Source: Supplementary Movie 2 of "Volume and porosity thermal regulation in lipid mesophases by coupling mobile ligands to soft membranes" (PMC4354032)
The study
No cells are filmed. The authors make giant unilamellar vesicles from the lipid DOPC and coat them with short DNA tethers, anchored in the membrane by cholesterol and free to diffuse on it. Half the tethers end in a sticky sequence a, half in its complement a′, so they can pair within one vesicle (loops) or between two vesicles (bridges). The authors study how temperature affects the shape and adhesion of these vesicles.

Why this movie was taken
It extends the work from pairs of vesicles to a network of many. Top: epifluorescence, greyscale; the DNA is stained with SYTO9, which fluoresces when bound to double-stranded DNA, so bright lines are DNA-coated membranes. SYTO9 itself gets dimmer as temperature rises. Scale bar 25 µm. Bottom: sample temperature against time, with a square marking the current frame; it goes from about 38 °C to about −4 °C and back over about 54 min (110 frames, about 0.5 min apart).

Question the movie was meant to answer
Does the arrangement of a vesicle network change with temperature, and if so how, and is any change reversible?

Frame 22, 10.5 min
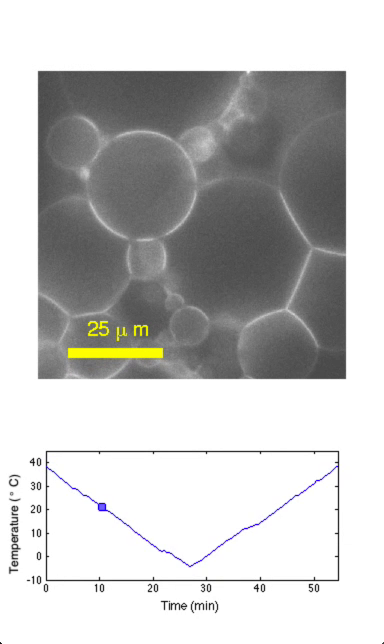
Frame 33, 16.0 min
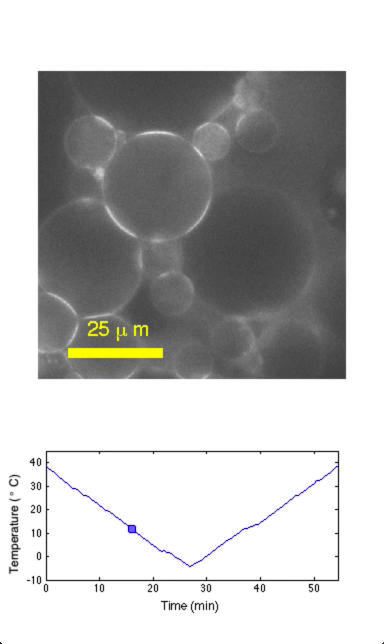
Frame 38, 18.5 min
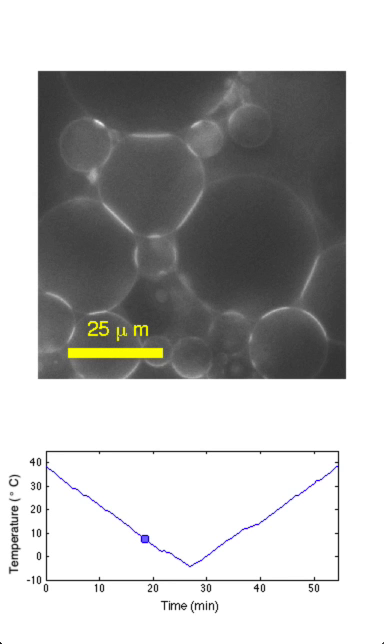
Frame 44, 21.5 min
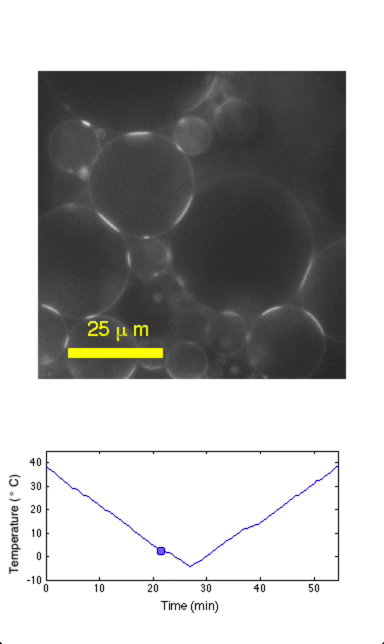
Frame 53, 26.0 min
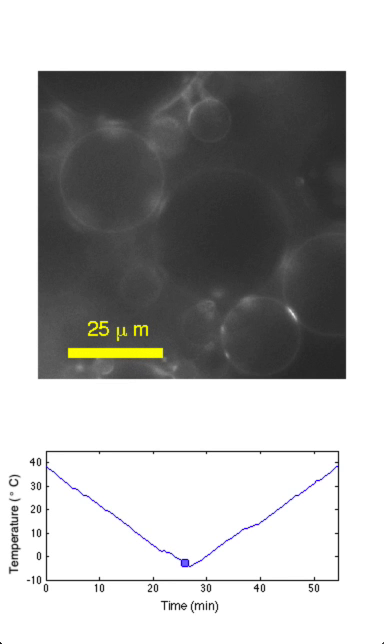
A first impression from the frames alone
A taut spherical vesicle becomes a flat-walled polygon in one half-minute step while cooling steadily. Seen: the vesicle keeps a circular outline from about 8 min (25 °C) to 16 min (11.5 °C). By 17 min (about 10 °C) it is a rounded triangle with straight contacts and a section about 12% smaller. Further cooling rounds it again at a smaller diameter. Known: bilayers lose area faster than water loses volume on cooling, and tense vesicles can open transient pores. Inference: stored stretch was released by a pore that let water out, and existing bridges then pulled the new slack into flat walls. Smooth membrane contraction cannot give this jump, and its direction is opposite to the rest of the cooling leg. It implies that a cooled adhesive network can reset its own vesicle volumes. No pore is seen, and a depth change occurs about a minute earlier.

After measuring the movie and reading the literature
A cooled taut vesicle suddenly slackens in network
While a network of DNA-linked lipid vesicles was being cooled, one tight round vesicle lost its tightness within half a minute, was pulled flat against its neighbours and afterwards stayed slacker and apparently smaller, most likely because its membrane briefly opened and leaked, an event the authors already describe for a vesicle pair.

What cannot be tested comes first: the movie has no depth stack, no trapped dye and one frame per half minute. The pore, the leak and the true volume are therefore inferred. The count is one step in one vesicle, out of five measured around it.

The step itself is real. I traced the upper vesicle through every frame. Cooling from 38 °C rounds it by about 29 °C. From 26 to 10.9 °C its section stays at about 645 µm² (radius 14.33 µm), and its contacts bulge into larger neighbours, as a tense, over-pressured vesicle should. Between frames 34 and 35 the section falls 13.6% and all three tracked contacts go flat, about 70 times the plateau noise. Further cooling rounds it again, at only 13.8-13.9 µm.

Focus did shift in the same interval: the central neighbour's section radius rose from 17.8 to 18.5 µm. But a like-sized shift at frames 31-32 left the upper vesicle round and unchanged. At matched depth it is round before (frame 30) and faceted after (frames 36-40). The change lasts: at 20 °C the vesicle is round at 645 µm² on cooling and a polygon of 546 µm² on heating.

The simplest account is the reader's. The membrane shrank around trapped fluid until stretched by perhaps 2.4%, a brief pore let fluid out, and DNA bridges flattened the slack membrane. Loss of tension is well supported. Loss of volume (8-11%) assumes near-equatorial sections. Two results sit awkwardly. The sphere area falls 5.5-7.6%, more than the roughly 3.4 ± 1.8% expected from thermal contraction. The authors' own section-based volume drifts by about 5% in a vesicle without steps. Merging lipid or budding may contribute.

The paper already reports this class of event. Its Methods describe sudden, irreversible relaxation on first cooling of adhering pairs, attributed to transient pores or merging lipid, and Supplementary Fig. 8 plots it. Samples for quantitative work were pre-cycled; Movie 1, a pair, shows no comparable jump. The network of Movie 2 probably was not fully relaxed, which is my inference. Figure 5b and 5d show the result, round at 17.9 °C and faceted at 17.3 °C on the way back, without comment, under the description 'qualitatively reversible'. Pore-and-reseal cycles in osmotically swollen vesicles are also in print.

What remains is modest: one well-resolved, uncommented example of a known relaxation inside a network, and a caution that this cycle was not fully reversible for at least one vesicle. Whether neighbours or network porosity were affected is not shown.

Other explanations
1. Focal-plane change through a static vesicle (about 3%). For: focus did shift in this very interval (central neighbour +0.71 µm). Against: the like-sized shift at frames 31-32 and the refocus at 29-30 did not change the upper vesicle; at matched depth it is round before and faceted after; a sphere cut at any height is a circle; the difference lasts to the end.
2. Area gain by merging with a small vesicle or lipid aggregate, the authors' other option (about 12%, alone). For: aggregates touch the vesicle. Against: the bright spot at left is still there afterwards; area gain at constant volume predicts re-rounding at 14.33 µm, but the largest circle found is 13.93 µm. Rests on near-equatorial sections, so not excluded.
3. Sudden strengthening of DNA bridging (about 2%). Against: not repeated or reversed at the same temperature on heating.
4. Budding or fission out of plane (about 3%). Would explain the extra loss of membrane area; no daughter seen, no z-stack.
5. Splice or mis-ordered frames: rejected; temperature marker and surroundings are continuous.

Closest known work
PMC4354032 (the source; opened) is nearest: same DNA-GUVs and cooling, sudden slackening with volume drop, irreversible hysteresis, same pore explanation. Differs: plotted for a pair, several small steps; not noted in the network. What is left as new: one uncommented example inside a network.
PMC4197780 (opened, passages): osmotically stretched giant vesicles release tension through short-lived pores and return to a flaccid state. Differs: osmotic drive, no adhesive network.
PMC9040846 (title and abstract opening only): review of giant-vesicle rupture under constant tension.
PMC5792463 (title and abstract opening only): lectin-linked vesicles form polygonal tissue-like clusters; no thermal step mentioned.

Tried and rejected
The first contour pass was quantised to 0.5 px (about 1.8% in area) and gave an over-flat plateau; replaced by sub-pixel contours. My earlier statement that neighbours keep their form was withdrawn after measurement: central and lower small vesicles change section across the step, in line with a focus shift. Lumen brightness: no clear step. Radii at frames 52-57 were not used for volume because focus changes strongly. The dip at frames 14-15 (section 623-628 µm², then 643) was not explained. Movie 3 segmentation failed after frame 44 because the two outlines separated in the mask; the vesicles look unchanged by eye. Steps in the other vesicles over the whole movie were not measured, as most leave focus. By eye at matched temperature the central and lower-right vesicles look alike on cooling and heating at 17-25 °C; the upper-left small one is also less round on heating, but it shares a contact with the vesicle that stepped.

